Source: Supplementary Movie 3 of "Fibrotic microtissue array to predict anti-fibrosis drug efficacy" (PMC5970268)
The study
The authors mix human lung cells with extracellular matrix, load the mixture into arrays of small wells containing flexible silicone (PDMS) micropillars, and use the cultures to model lung fibrosis and test drugs.

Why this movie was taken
It is part of the basic description of the system, following one well of the square, single-leaflet design after seeding. The cells are primary human lung cells, either lung fibroblasts or small airway epithelial cells; which of the two is not stated for this movie. The matrix in the standard protocol is rat-tail collagen type I at 3 mg/ml. No drug or TGF-β1 treatment is mentioned. The view is a single grey transmitted-light panel, probably phase contrast, with no fluorescent marker. The eight dark rings with bright centres, arranged in a square, are the micropillars seen from above. The printed clock runs from 00:00 to 14:00 hours; the frame interval is not stated and there is no scale bar.

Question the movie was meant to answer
What do the cells and the matrix do in the hours after seeding, when and where do changes occur, and do the micropillars change?

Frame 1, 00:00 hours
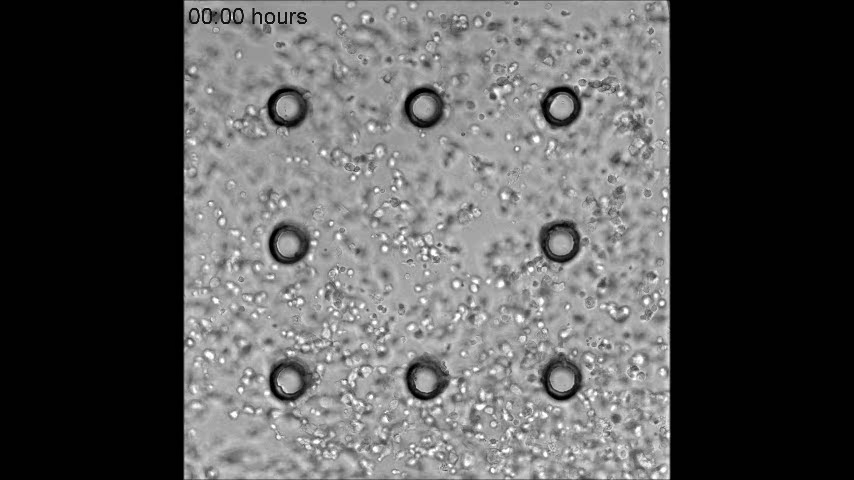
Primary human lung cells have just been mixed into a matrix, probably collagen I, and have not yet begun to build a tissue. Nearly all are still round, singly or in small clumps, without visible protrusions, as expected of cells recently detached from culture plastic whose integrin adhesions and actin stress fibres must be rebuilt. They lie at many depths, some sharp and others blurred, so they are suspended through a three-dimensional layer rather than spread on a floor. Seeding is uneven: cells crowd around one row of pillars and are sparser around the opposite row.

In other collagen cultures, fibroblasts extend processes, grip fibrils through integrins and pull with actomyosin, compacting the gel; epithelial cells can also contract collagen, often while clustering. Here the eight flexible pillars should anchor the shrinking gel, so tension would build between them and bend them inward, making the pillars force gauges.

None of that is evident yet. Cells reach the well walls with no tissue edge, so the gel probably still fills the well; the collagen itself cannot be resolved. The pillars stand in a regular square, the reference for later deflection. The movie will test when cells spread, where the matrix withdraws first, and whether the pillars yield.

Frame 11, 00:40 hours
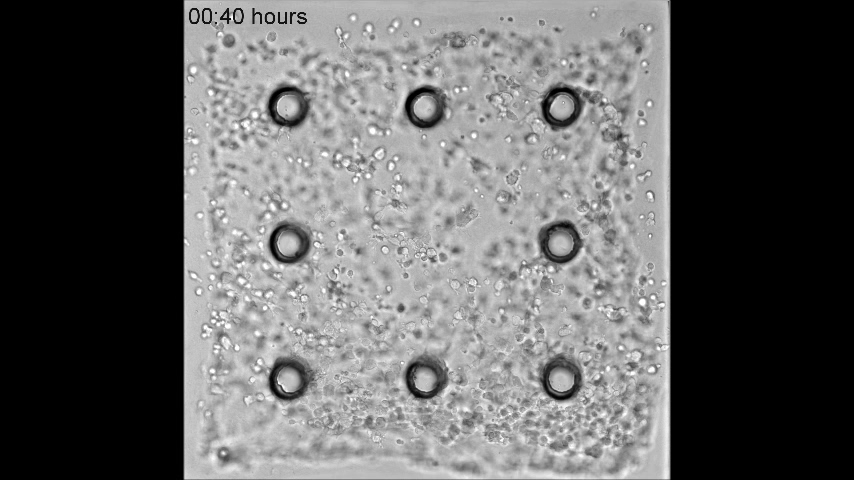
The gel has begun to compact within 40 minutes, pulling away from all four walls while the pillars hold its interior. A cell-packed edge now lies inside a nearly clear margin, and the clumps outside the pillars on one side have moved inward together, as cells carried by a shrinking matrix would. Clumps between the pillars have barely shifted, so the unanchored rim yields first. Scattered round cells remain in the margin. Along one side, a chain that lay almost against the wall appears to have moved inward by about a quarter to a third of a pillar width, so some of these cells are probably held in a thin, sparse outer gel rather than settled on the floor.

Most cells are still rounded, but many are less refractile and a few carry short processes, suggesting that adhesion and spreading have started. Known collagen compaction by cells suggests early actomyosin traction through integrins, with many weak pulls adding up in a soft gel. Release of the gel from the walls or passive shrinkage could contribute; no cell-free control is shown.

The pillars show no clear deflection, so tension is probably still too small to bend them visibly.

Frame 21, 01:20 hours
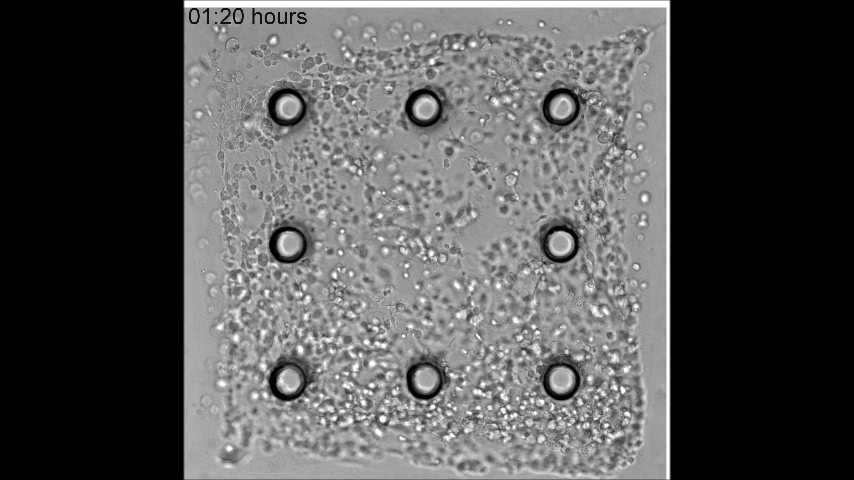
The gel keeps compacting from its free rim, but more slowly and unevenly. The border has withdrawn clearly along one side wall and slightly along the opposite one, while the edge beside the densely seeded row has hardly moved. One corner is drawn out to a point toward the well corner, as if the matrix still sticks there while neighbouring edges retreat.

Along the side that withdrew most, some cells are now spindle-shaped or linked in strands parallel to the border. Tension along a free edge probably guides this alignment, as in other collagen gels, though retraction could also crowd cells into line. Most interior cells remain rounded.

The focal plane has changed, so the apparently greater number of distinct cells does not show proliferation. Margin cells blur while the rim sharpens, so they lie at a different depth from the main border; this does not tell whether a thin matrix still holds them.

The pillars keep their spacing, so they anchor the gel without measurable bending.

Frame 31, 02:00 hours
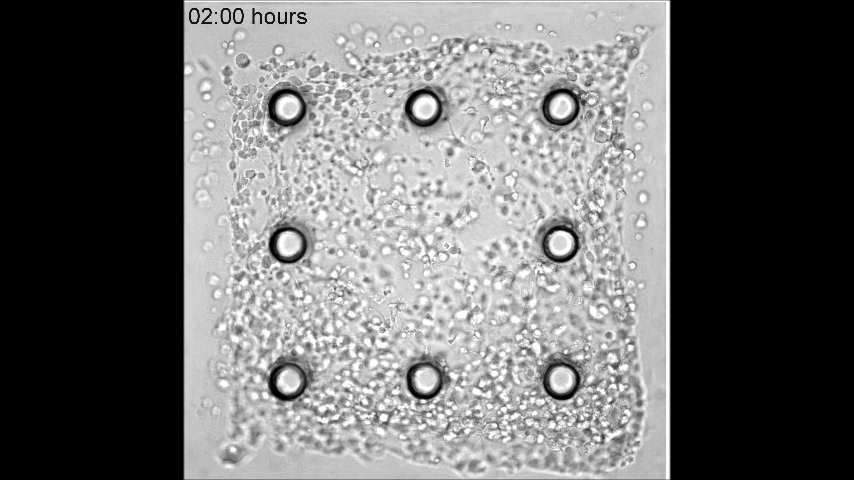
Compaction continues at the rim while interior cells now build protrusions. The gel border retreats again along the side that led before, and slightly along the opposite wall. The edge beside the densely seeded row barely moves, so local cell number alone does not set retraction; wall adhesion or gel thickness probably matters too. The pointed corner still reaches toward the well corner, consistent with residual attachment.

At the leading rim, cells lie closer together and the strands seen earlier are less distinct. This favours crowding by shrinking matrix over stable, tension-guided alignment.

Between the pillars, cell bodies hardly shift, but several have elongated or branched. One beside a pillar has lengthened a thin process almost to its edge, although contact in depth cannot be confirmed. Such processes probably reflect actin-driven extension and integrin attachment to the matrix, the machinery that transmits actomyosin pull. Most interior cells remain rounded.

The pillars stay in place, so any tension remains below visible bending.

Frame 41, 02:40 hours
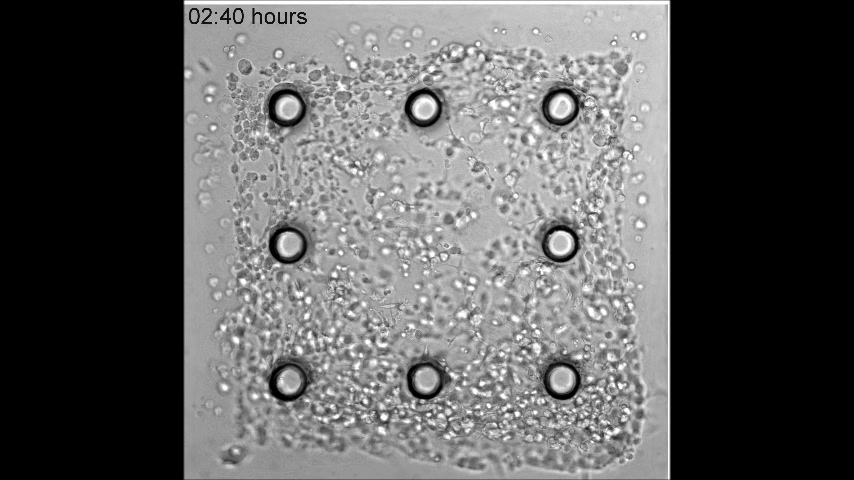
The gel has lost its hold at the pointed corner and recoiled toward the nearest pillar. The drawn-out tip is gone, the corner is blunt, and a large dark cell that sat near the tip has moved inward with it by about half a pillar width. This supports the earlier reading of residual attachment: the tip was probably held under tension by cell traction until adhesion to the well failed, though slow peeling and sudden release cannot be told apart at this interval. At the diagonally opposite corner, a cell clump now stands apart from the retreating gel, probably stuck to the well.

The leading border withdraws again, while the edge beside the densely seeded row still barely moves. Margin cells largely stay put, so the matrix is moving rather than everything drifting.

Inside, a cell beside one mid-side pillar shows a longer, branched process, so spreading continues, but most cells remain rounded. The pillars show no measurable bending, even beside the released corner.

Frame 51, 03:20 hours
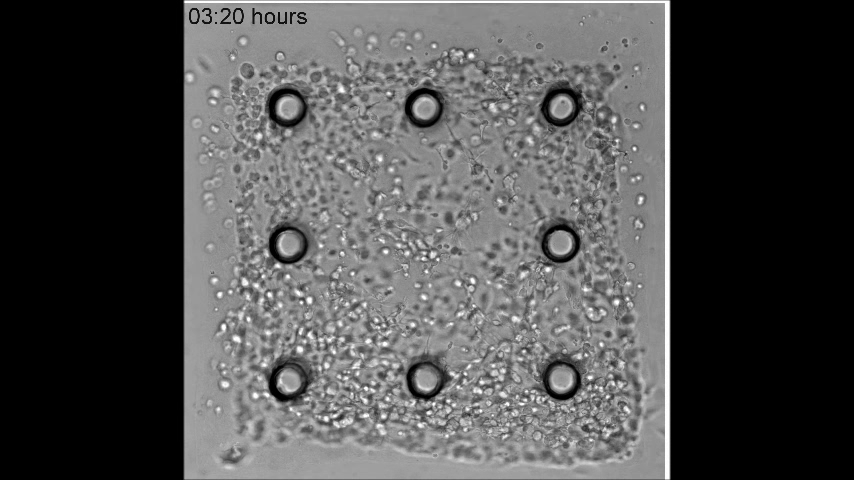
The gel keeps compacting, and the rim beside the densely seeded row, slow until now, has begun to retreat: its cells move toward the pillars while the clump stranded at the nearby corner stays put. This delayed start suggests that the matrix there was held back, perhaps by the wall or by a thicker gel, rather than lacking traction.

The released corner draws in further, carrying the same large dark cell, and a notch now indents the adjacent edge near the corner pillar. Continued movement favours gradual peeling or creep over one complete snap, with the pillar probably anchoring matrix as the unsupported rim yields.

Between the pillars, one cell has become more branched and another, near the centre, now shows fine radiating processes. These are probably actin-driven extensions probing the collagen, which would widen the cells' grip. A rim cell also extends a process into the margin, so spreading need not point inward. Many cells remain rounded, and no pillar visibly bends.

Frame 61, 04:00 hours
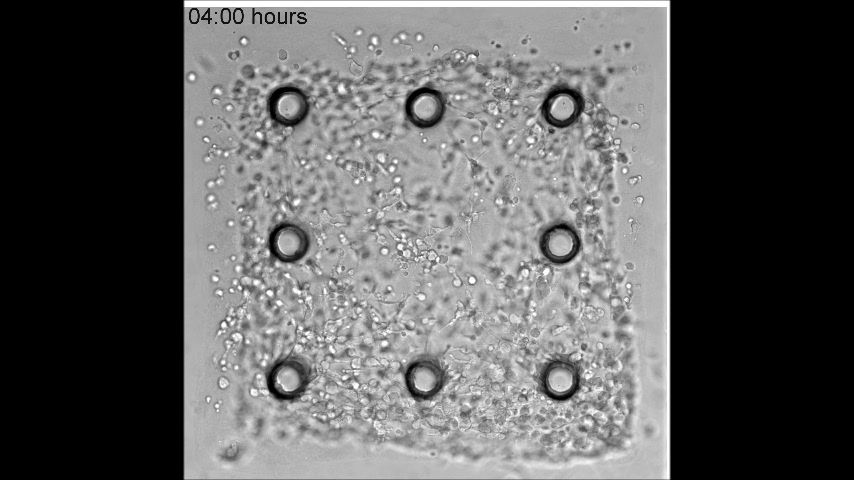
Between the pillars, spreading now advances more clearly than rim compaction. The cell near the centre, which had fine radiating processes, now shows one process much longer than before; its body lies out of this focal plane, so it looks slender without having necessarily thinned. Another spread, many-pointed cell is now distinct beside a mid-side pillar. Actin-driven protrusions probably find collagen fibrils, and those that hold through integrins lengthen. A change in focus makes counts of spread cells unreliable, and many cells remain round.

Around the densely seeded row, fine striations fan from the inward faces of the pillars, and thin strands run between two of them. These could be cell processes or collagen drawn taut around the anchors; sharper focus may contribute to their appearance.

The side borders creep inward slightly, while the edge beside the dense row hardly advances. One cell in the margin has elongated and branched, so spreading does not require the dense part of the gel. The pillars show no clear bending: any tension remains too small to resolve.

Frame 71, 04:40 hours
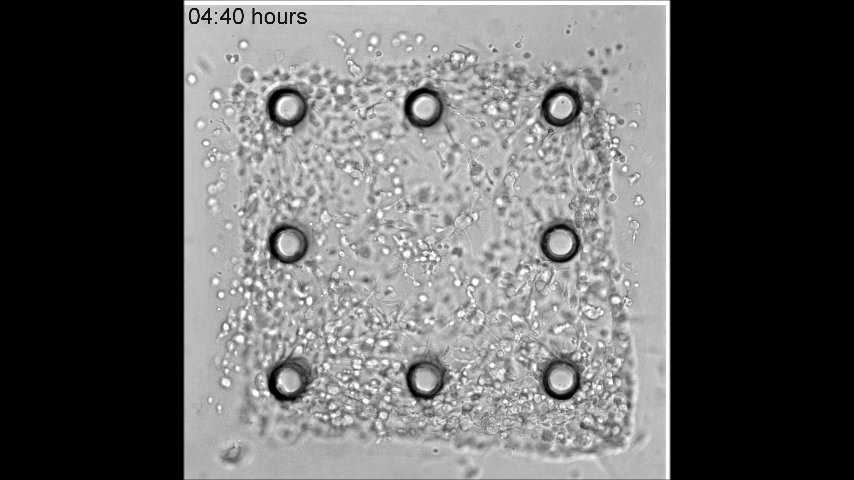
The gel's slowest edge, beside the densely seeded row, retreats again, by about a tenth to a quarter of a pillar width, while the side borders move less. The cells behind this edge travel with it. This supports the earlier view that the edge was held back rather than lacking traction.

Between the pillars, the cells keep the shapes they have built. The central cell's body is back in focus and its long process still runs in the same direction, beside several shorter ones, so the process is a lasting protrusion rather than a brief probe. It is probably anchored to matrix, which would give the cell a stable grip for pulling. A row of rounded cells nearby has become compact and irregular, probably as its members adhere and spread. Brighter round cells in the dense region reflect focus, not rounding up.

Striations beside the pillars persist, but the pillars show no consistent inward displacement; they anchor the gel without resolvable bending.

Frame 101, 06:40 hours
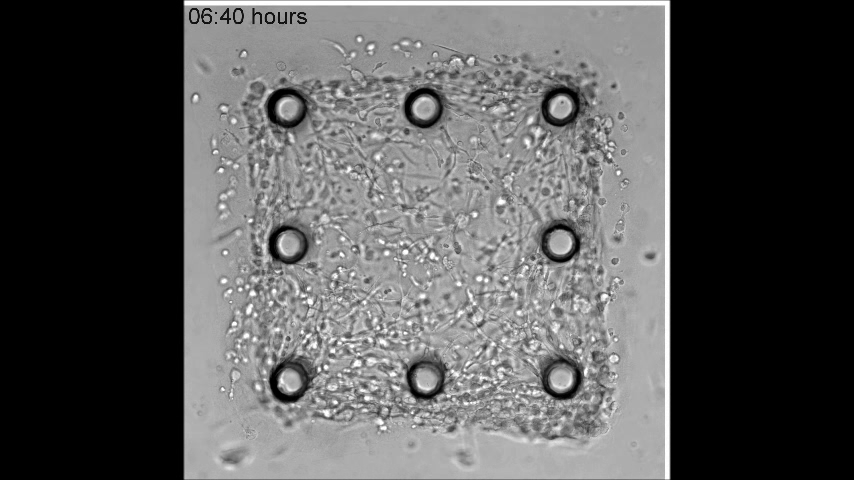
The tissue is changing from a gel of mostly rounded cells into a network of elongated cells organised around its anchors. Many interior cells are now spindle-shaped or branched, and long strands run between neighbouring pillars along the sides, while others fan inward from the corner pillars. Their spread across several regions makes focus alone an unlikely explanation. Cells probably pull collagen taut between fixed points, then align along it, so that traction and alignment reinforce each other. The spindle shapes favour fibroblasts but do not prove it.

The edge beside the dense row, the slowest until now, retreats over these two hours by roughly a third to a half of a pillar width, and the corner beyond it becomes blunt and is drawn toward its pillar. Rounded cells still lie outside the side borders, but they have not been left behind: the chains move inward by about a fifth of a pillar width on one side and a third on the other while keeping their order. A thin outer matrix, itself contracting, probably tethers them.

Dark material thickens on the inward faces of the corner pillars beside the dense row, probably gathered cells and matrix, but the pillars show no resolvable bending.

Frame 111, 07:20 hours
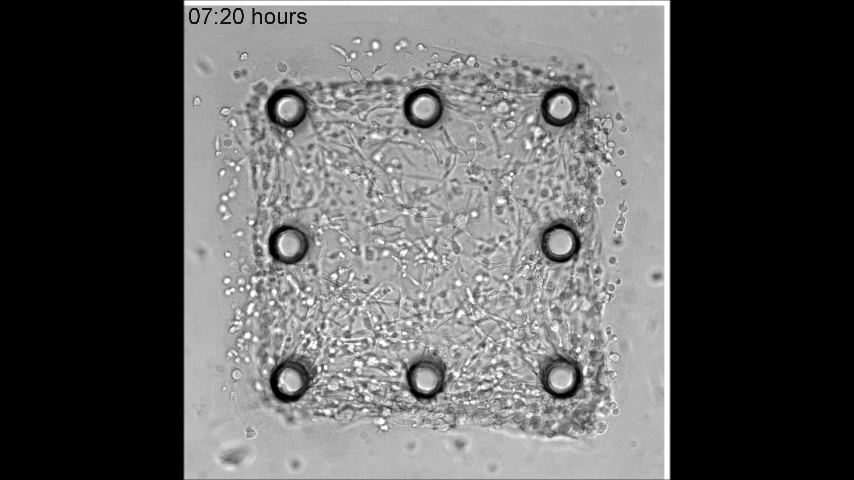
The cells are strengthening a tension-bearing network around the pillars while the rim shrinks only slightly. At the corner pillar where the dense row meets the side that still has many shed cells, diagonal strands now run more continuously into the interior, and more elongated cells line up between this pillar and its mid-side neighbour. This fits the idea that traction pulls collagen taut and cells then align along it, although sharper focus may exaggerate the change.

Just outside that corner pillar, the border slips inward and leaves a few round cells protruding or isolated where the edge had been, so weakly attached cells are probably not carried with the contracting matrix. Along the opposite row, the rim is drawn straighter between two pillars, as an anchored edge under tension would be.

One tailed cell in the margin now looks rounder, so protrusions outside the gel may be reversible. The dark collars around the dense-row pillars thicken slightly, but the pillars' centres stay in place: load is probably building below visible bending.

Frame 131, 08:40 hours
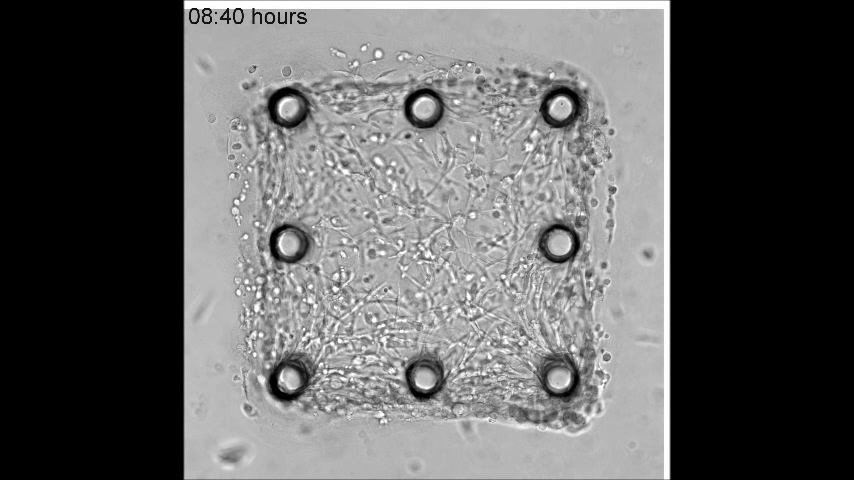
The cells are drawing the tissue into tighter bundles around its anchors. At the corner pillars of the dense row, loose striations have become denser, more continuous fans running diagonally into the interior, and the middle pillar of that row now sends strands to both sides. More interior cells are elongated along these lines and fewer are round. Growth of the fans through the interval fits mutual reinforcement of actomyosin traction and alignment, although a focus shift sharpens them.

At the corner beyond the dense row, the rim pulls in and its cells pack into a dark, compact band.

The chains of cells outside both side borders move inward faster than before, by about a quarter to a third of a pillar width, roughly in step and keeping much of their order. A faint outer edge now runs along parts of these chains and curves around a corner of the opposite row. This supports a thin, nearly invisible outer matrix layer that tethers the cells and is itself contracting.

The pillars are at the limit of what can be resolved: the distances between opposite corner pillars have shortened, by the equivalent of about 3 per cent of a pillar width for each top. This may be the first yielding, but a change of focus can produce shifts almost as large.

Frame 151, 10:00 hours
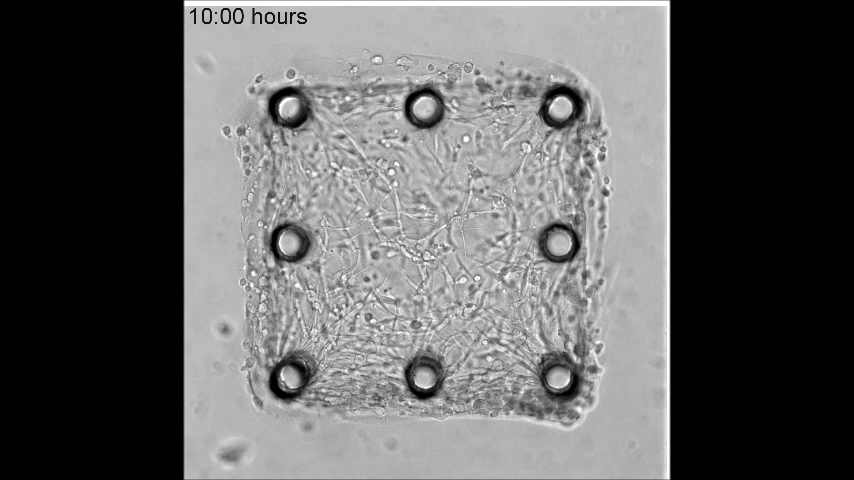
The cells are consolidating the tissue and have begun to move its anchors: the outer layer keeps shrinking while the pillar-anchored fans persist and become more continuous. The chains outside both side borders move inward again, by roughly a quarter of a pillar width where they move most. The faint outer edge is now continuous and joins many of their cells, which supports a thin contracting matrix layer tethering them. Near one corner of the opposite row, a pair of round cells protrudes beyond this edge, so some cells are probably only loosely held.

At the corner beyond the dense row, separate rounded cells become a more compact mass with a smoother outline, drawn closer to the pillar. Matrix compaction probably packs them together, perhaps aided by cell-cell adhesion.

Inside, long processes form a more connected network and fewer cells look round, although changed focus removes some of their bright appearance.

The corner pillars now lean inward slightly. Their lit centres have moved toward the middle by about 4 per cent of a pillar width on average, and those beside the dense row and one beside the opposite row look narrowed on the inward side. The mid-side pillars have hardly moved, which argues against a change of magnification or focus alone. Corners are pulled along two edges and a diagonal fan, so they should yield first.

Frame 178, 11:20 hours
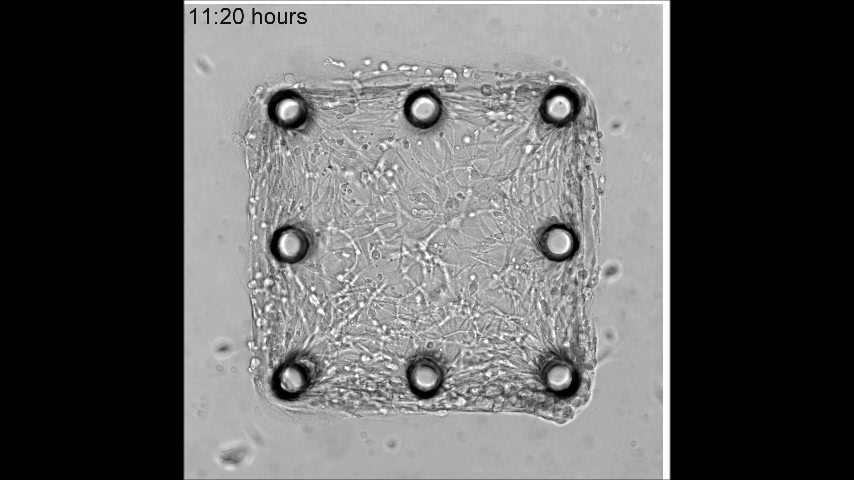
The cells keep compacting the outer matrix layer while the pillar-held interior stays almost stationary, as expected if pulls across the middle nearly balance. The cell chains outside both side borders slide inward again, by up to about a quarter of a pillar width, and the rim beyond the dense row draws in slightly. Much of the shift is present by 10:40, with only small changes afterwards. In the centre, a long oblique process keeps its place and direction.

Along the side rims, many cells now appear elongated parallel to the edge, and taut strands run outside the opposite row, whereas processes in the middle point in many directions. Tension along these free borders probably guides the alignment, as in other square fibroblast microtissues, where actin and collagen align along the sides and stay mostly random in the centre (PMC9911700). Refocusing by 10:40 exaggerates it and the sharper fans at the corner pillars.

That refocus resolves distinct, packed cells in the mass beyond the dense row, so its earlier smooth, dark look does not show that the cells had fused or formed tight cell-cell junctions.

The corner pillars lean a little further, to about 5 to 6 per cent of a pillar width from their early positions, and the mid-side pillars by about half as much. The lean survives the refocusing, so cell traction is probably bending them slowly.

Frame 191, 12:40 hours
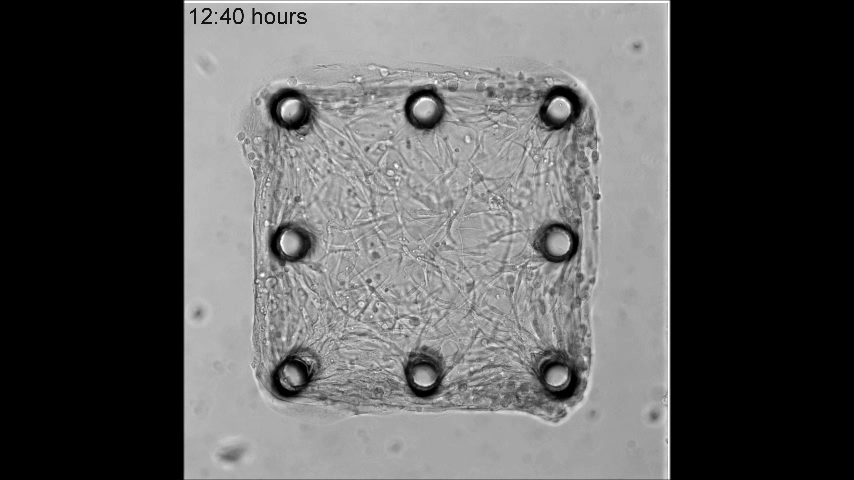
The cells keep tightening the outer matrix while the load-bearing network spreads to the mid-side anchors. On the side rim that has been shedding round cells, the border between pillars moves inward by about a tenth of a pillar width and becomes straighter. A small cluster near its corner with the opposite row still stands out beyond this border, although its outermost cell has moved inward by a similar distance. This leaves a step in the border, so the outer layer is probably thinner or more weakly coupled there. The chain outside the opposite row also creeps inward; the other borders barely change.

Dark material now tapers into the interior from a mid-side pillar, and the dense-row collars persist. Cells and aligned collagen probably gather where traction converges, although refocusing sharpens these details and a leaning pillar would show its own side wall there. Refocusing also explains the loss of bright round cells, which is not evidence of sudden spreading or death.

The corner pillars keep bending: their lit centres now sit about 7 to 9 per cent of a pillar width inward on average, most at the two dense-row corners, where the rim of one looks doubled as its top slides over a fixed base. The mid-side pillars have moved less than half as far, so the corners carry the most visible load.

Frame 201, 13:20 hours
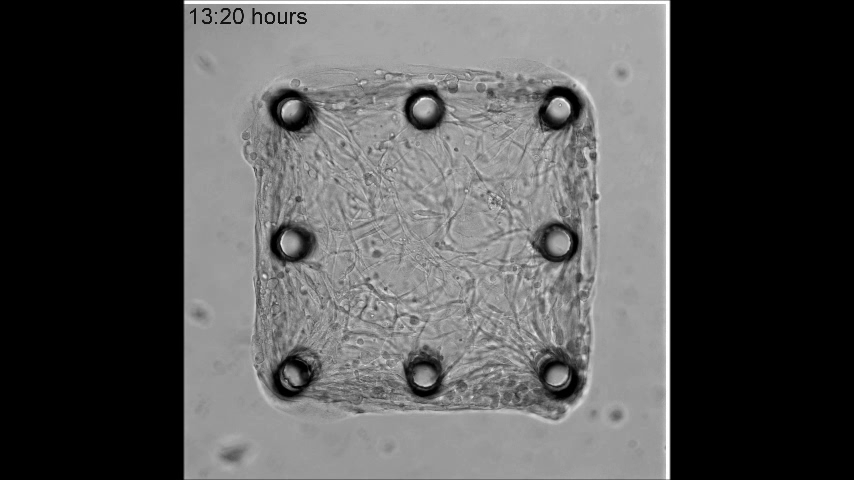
The outer layer is still tightening, and the part that lagged is now catching up. The small cluster that formed a step in the side border moves inward by about a tenth of a pillar width, while the straighter rim beside it shifts less. Its round cells travel together inside a smoother, curved edge, so they are still mechanically coupled to the contracting matrix, only later or more weakly than their neighbours. The other borders barely move, as expected if the compacted rim has stiffened or the anchors now carry more of the load.

Fans at the corner pillars persist, and the tapered material beside the mid-side pillars remains, so these are lasting load paths through cells and probably aligned collagen. In the middle, a new focal plane hides some processes and reveals others, so the sparser look does not show that cells withdrew or left.

The corner pillars lean further while the borders nearly stall, to about a tenth of a pillar width on average and about a seventh at the two dense-row corners. The light passing through one of these corners is now squeezed into a narrow lens, as expected when a tilted top overlaps its base less. Tension is therefore probably still rising even though the outline hardly changes.

